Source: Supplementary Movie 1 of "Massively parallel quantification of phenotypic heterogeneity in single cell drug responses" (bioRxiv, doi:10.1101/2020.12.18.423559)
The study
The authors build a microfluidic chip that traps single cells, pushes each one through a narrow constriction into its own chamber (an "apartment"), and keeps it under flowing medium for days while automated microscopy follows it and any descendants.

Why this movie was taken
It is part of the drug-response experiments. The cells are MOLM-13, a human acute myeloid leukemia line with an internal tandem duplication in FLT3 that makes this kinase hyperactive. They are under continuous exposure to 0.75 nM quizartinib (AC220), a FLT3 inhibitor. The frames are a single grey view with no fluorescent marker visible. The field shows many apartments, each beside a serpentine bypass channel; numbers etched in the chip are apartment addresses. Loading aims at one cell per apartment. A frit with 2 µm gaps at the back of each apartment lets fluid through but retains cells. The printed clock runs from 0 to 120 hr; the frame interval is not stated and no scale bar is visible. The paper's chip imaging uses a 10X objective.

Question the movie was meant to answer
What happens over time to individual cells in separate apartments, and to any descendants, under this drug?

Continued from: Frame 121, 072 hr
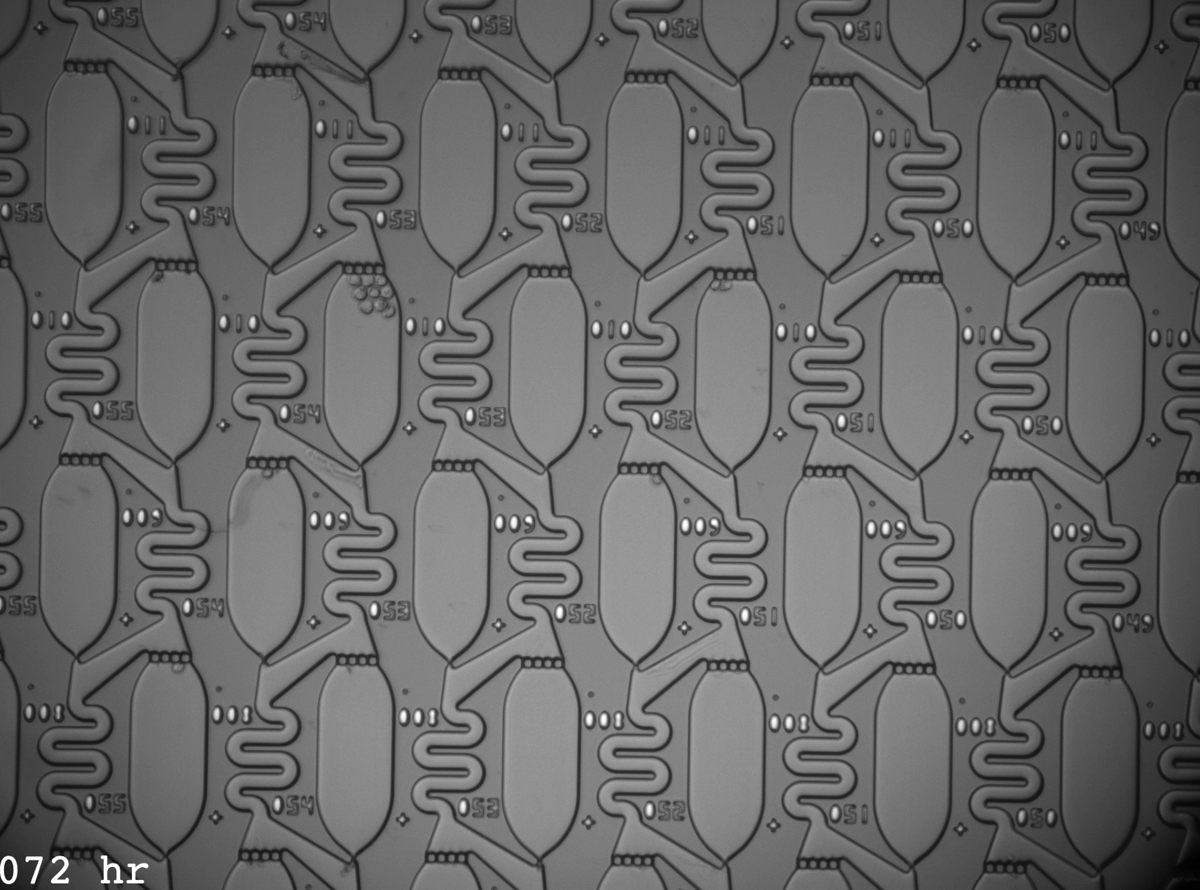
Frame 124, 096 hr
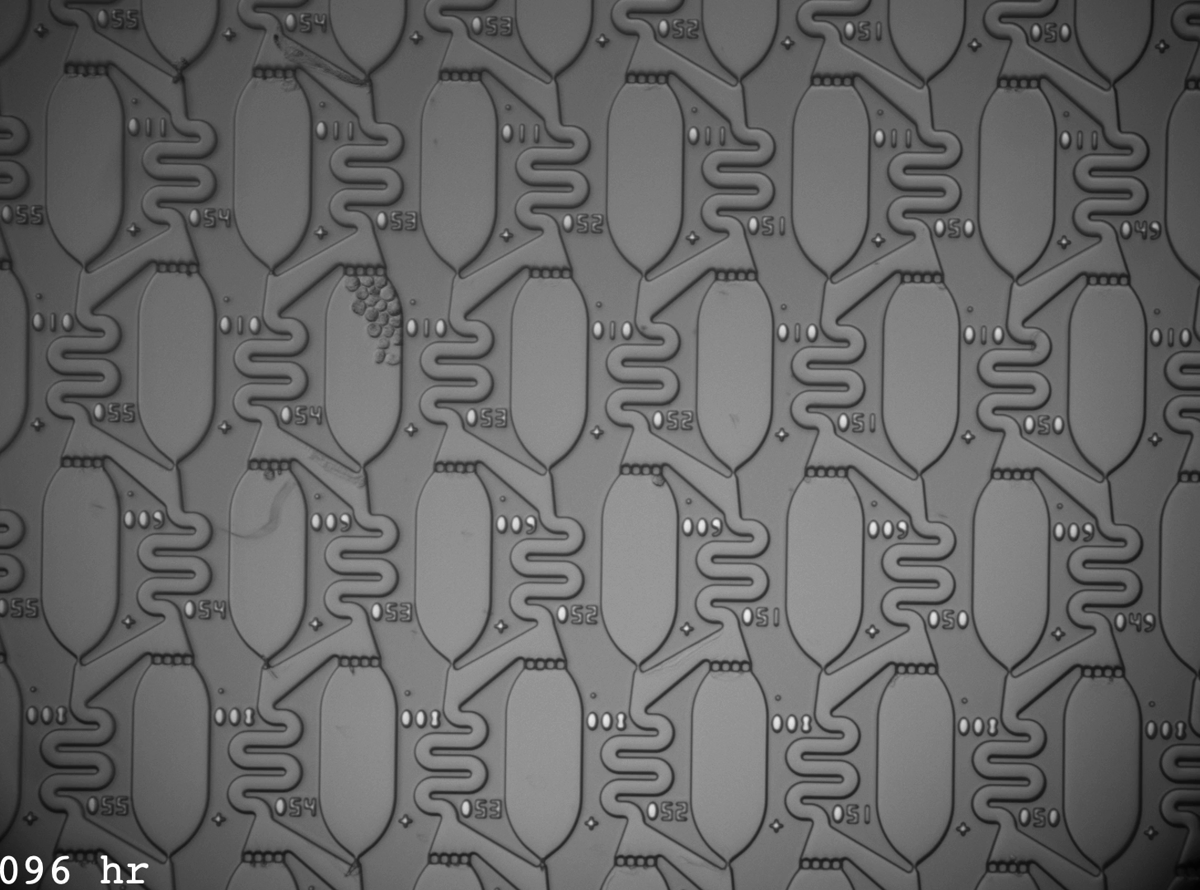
The surviving MOLM-13 colony has roughly doubled again, from nine to about twenty cells, while almost every other group is gone. The colony now extends from the frit along one side wall, its cells mostly round and intact, as expected of non-adherent blasts that accumulate where they are retained. Two near-doublings in successive days make capture of strays an unlikely main source and indicate little net death. The colony may still have more than one founder, because its apartment went from one cell to four in the first day.

This growth weakens the suggestion of short-lived inherited survival proteins, which dilution and turnover should have eroded. A more stable tolerance now seems likelier, perhaps through residual FLT3-ITD output or RAS-ERK reactivation. The slow gain from four to five between 24 and 48 hr could mean the cells adapted rather than began tolerant, or that deaths offset births.

Elsewhere, the remaining pair and two single bodies have disappeared, leaving two dark, compact remnants, probably dead. The close-up frits stay essentially bare, with only faint residue, so no hidden survivors have regrown there.

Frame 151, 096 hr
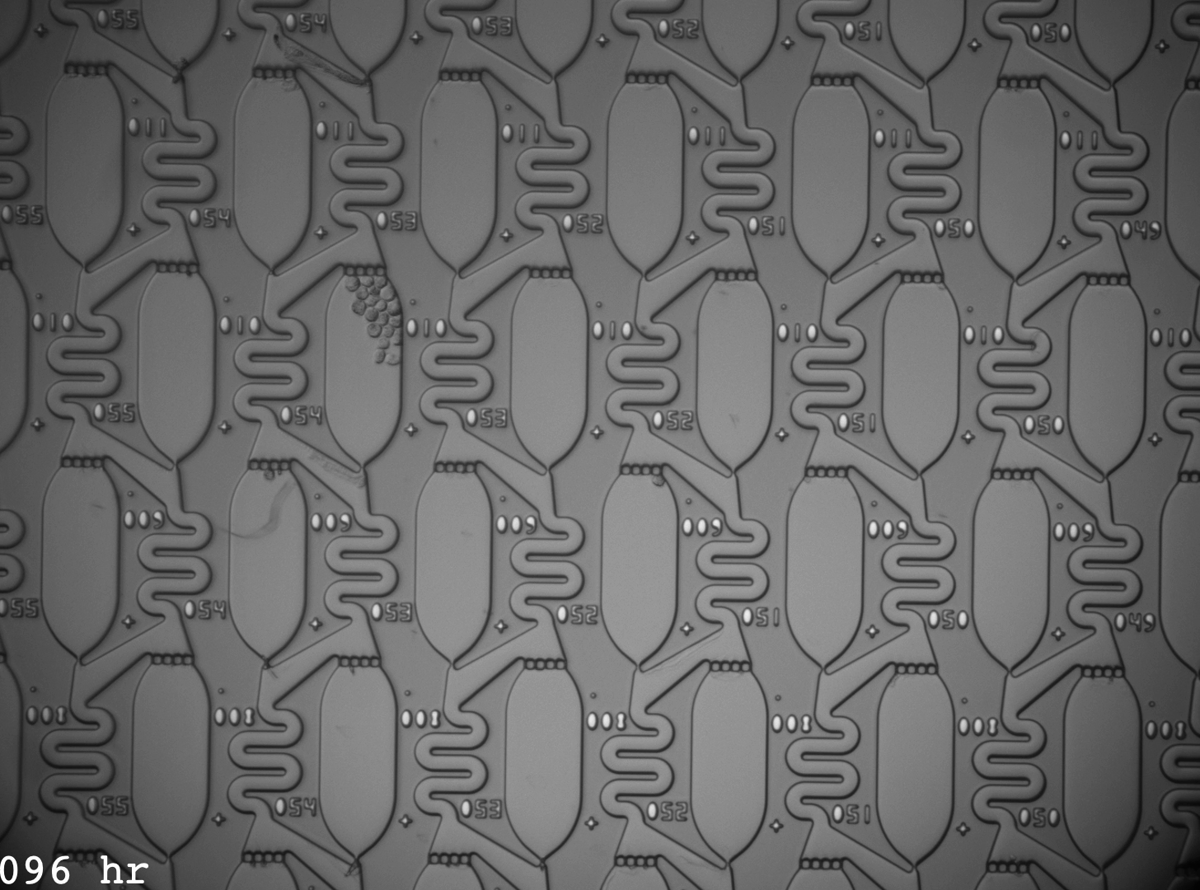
The MOLM-13 cells show no visible change: the colony keeps its roughly twenty cells in the same packing along the side wall, the dark remnants stay at their frits, and the close-up apartments remain empty. Among twenty cycling, unanchored cells, some division or reshuffling would be expected within a few hours. With the clock still at 96 hr, this is most likely the same time point being held, so it is not evidence of arrest under quizartinib.

If the colony's drug tolerance is stable, it should reach about forty cells by 120 hr. A smaller gain would suggest delayed inhibition, crowding or cell loss, though the flowing medium makes nutrient exhaustion less likely.

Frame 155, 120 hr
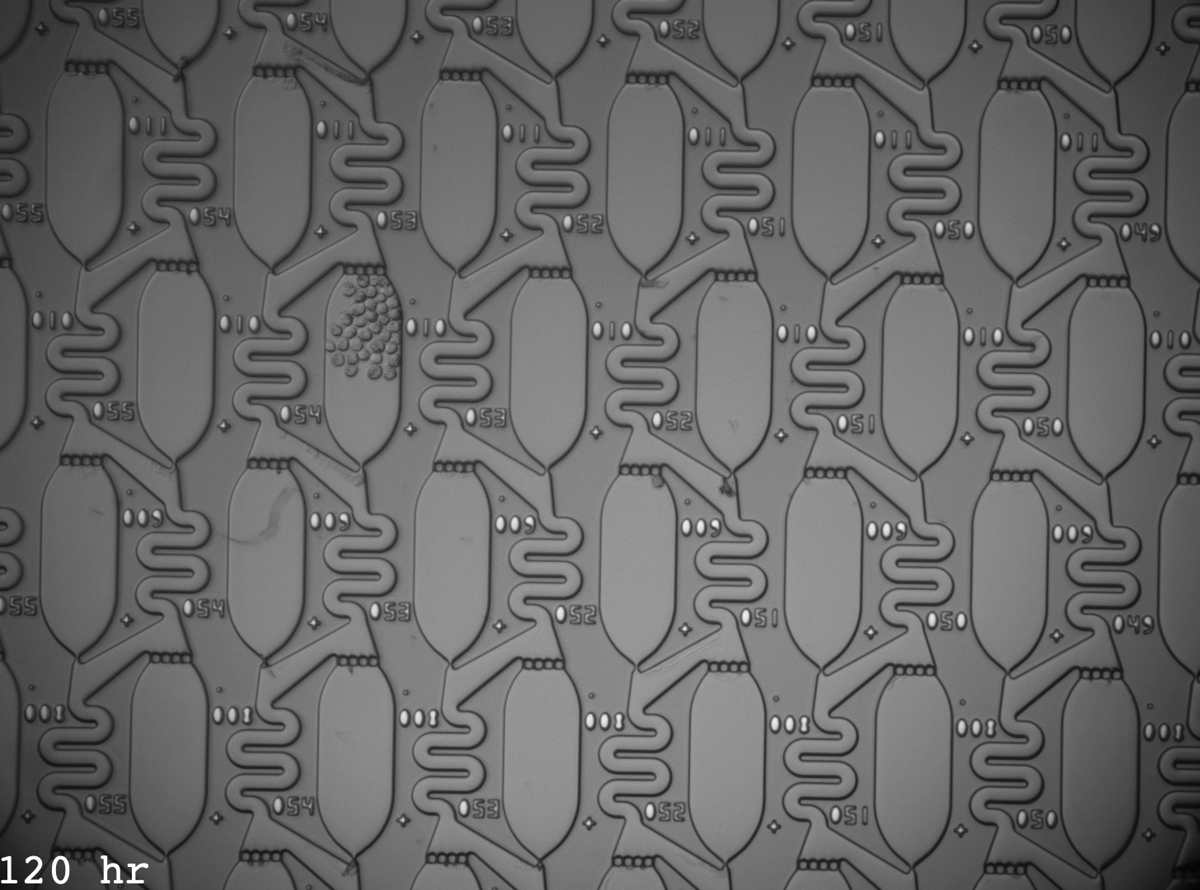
The surviving MOLM-13 colony has roughly doubled a third time, from about twenty to just under forty cells, as expected if its tolerance of quizartinib is stable. From five cells at 48 hr this is one doubling in about 24 to 25 hours. Its cells are still mostly round and intact, and they now spread across the apartment's width. With about half the chamber free, crowding does not yet appear to slow growth. Sustaining this pace for three days argues further against briefly inherited survival proteins. The debris film at its entry has thinned while growth continued, which makes poor drug delivery a less likely sole cause. Residual FLT3-ITD output or RAS-ERK reactivation could drive this, and in other work MOLM-13 lines selected in quizartinib carried FLT3 kinase-domain mutations (PMC7082118), but no marker here separates a mutation from a stable non-genetic state.

No other apartment shows regrowth. One compact body, probably dead, persists at its frit; another has gone, and irregular debris has appeared at two other entries.

Thus low-dose drug exposure ends with one productive apartment among many empty ones. Because cells can wash out and this colony may have had several founders, that ratio is not a resistance frequency.

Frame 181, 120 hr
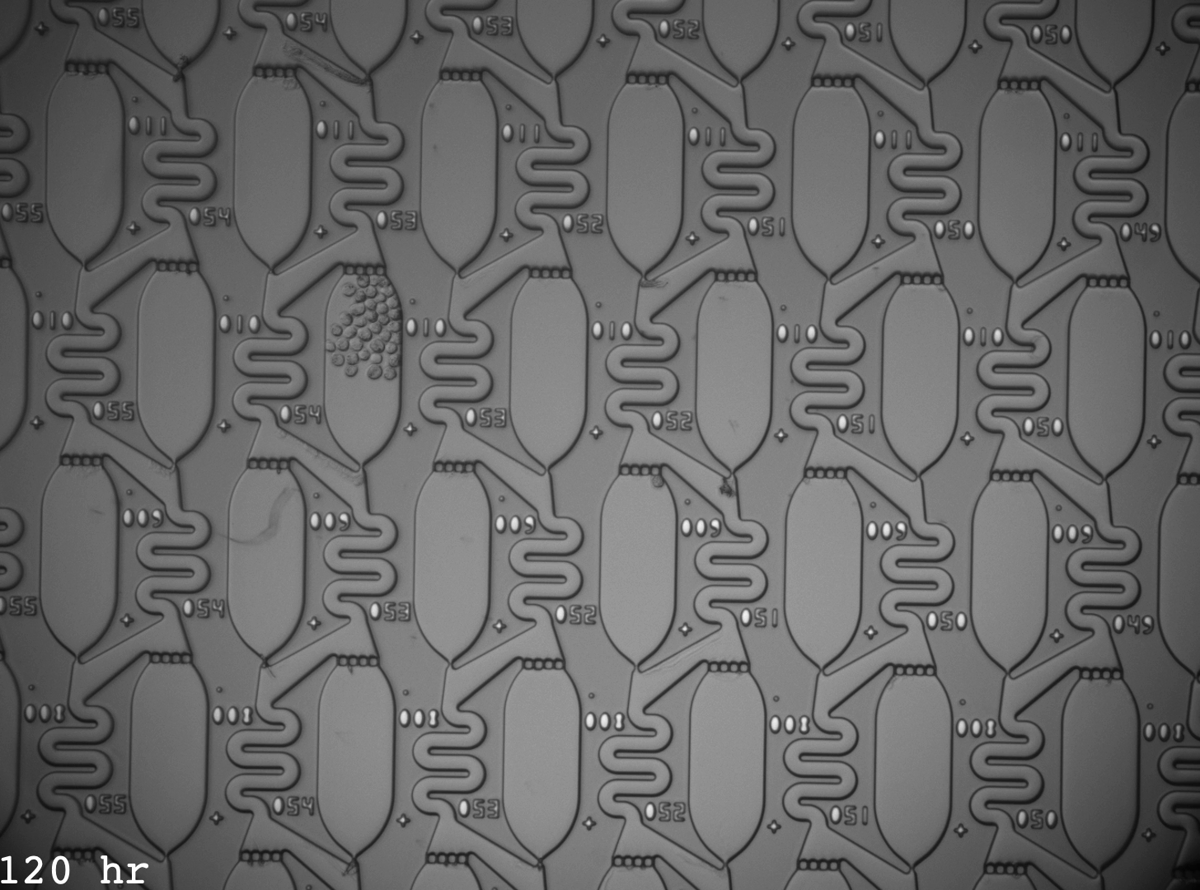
The MOLM-13 colony shows no visible change: its nearly forty cells keep the same packing, the compact body stays at its frit, and no bare apartment gains a cell. With the clock still at 120 hr, this is most likely one time point being held, so it does not show that the colony has stopped cycling under quizartinib.

A stable, cell-intrinsic tolerance is not the only reading, because this colony was already the largest group at 48 hr. Grouped cells might have helped one another through secreted survival factors or contact, and a larger group is less likely to lose every member by chance. Group size was not enough, however: another apartment held four or five bodies at 24 hr and ended with one probably dead body, though some of those may already have been dying.

Testing for tolerance would require recovering these cells, rechallenging them with the drug and measuring FLT3 and RAS-ERK activity. An untreated control would help separate drug killing from washout.

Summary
MOLM-13 blasts depend on hyperactive FLT3-ITD, which in other work drives STAT5, PI3K-AKT and RAS-ERK to sustain cycling and survival. Quizartinib blocks this kinase, but 0.75 nM, near the half-inhibiting dose reported for this line (PMC7082118), probably leaves some signalling. At 0 hr nearly every apartment holds one round, non-adherent cell at the frit. By 24 hr eight of these hold two, most simply one division under drug, two hold four or more, and nine frits have emptied. By 48 hr loss outweighs division: pairs disappear or become remnants, which fits apoptosis, although washout is possible. From 72 hr the outcome is lopsided. One colony grows from five cells at 48 hr to nine at 72, about twenty at 96 and just under forty at 120 hr, one doubling in about 24 to 25 hours. All other groups vanish or leave one compact, probably dead body. Nominal exposure is shared, so the contrast could reflect differences among cells, chance survival of small groups, or local flow, because a film of debris lay at this colony's entry from 24 hr and thinned later.

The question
Partly answered. The 0, 24 and 48 hr frames show that many founders probably divided before their groups shrank, and the 72, 96 and 120 hr frames show near-total loss beside one expanding colony. Of two dozen fully visible apartments, only one is productive at the end. The movie therefore shows that fates diverge, but not why. It holds six time points, one per day, with no death marker and no untreated control, and cells can leave or enter apartments. The authors' title calls the survivor a drug-resistant clone, and its apartment did hold one visible cell at 0 hr. The jump from one to four by 24 hr needs two fast divisions or an arrival, so these frames alone leave single-founder descent unproven. Resistance frequency cannot be calculated.

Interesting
First, loss often follows a gain: ten apartments gained cells by 24 hr, yet nine of them were lost or left only a remnant by 96 hr. Drug-exposed cells may complete a cycle while survival proteins such as MCL-1 decline. I am moderately confident of the order, less of the mechanism, because two of those gains could be cells waiting at the entry at 0 hr. Imaging every 15 minutes with annexin V and a cell-cycle reporter would test it.

Second, the surviving colony gained little between 24 and 48 hr, from four to five cells, then nearly doubled every day without slowing. This could be adaptation, early deaths balancing births, or pre-existing tolerance, which lineage tracing in this line supports at a higher dose (PMC7618455). The growth is clear; the lag is uncertain because early counts are small. Recovering, rechallenging and sequencing the colony, with phospho-STAT5 and phospho-ERK measurements, could separate these.

Third, several groups of two or three at 48 hr were lost or reduced together by 72 hr, and a group of four or five at 24 hr also failed, so group size alone did not protect cells. Relatives may share survival factors, or cells may have washed out together. My confidence is low. Comparing death times of related and unrelated cells, with an untreated washout control, would tell.

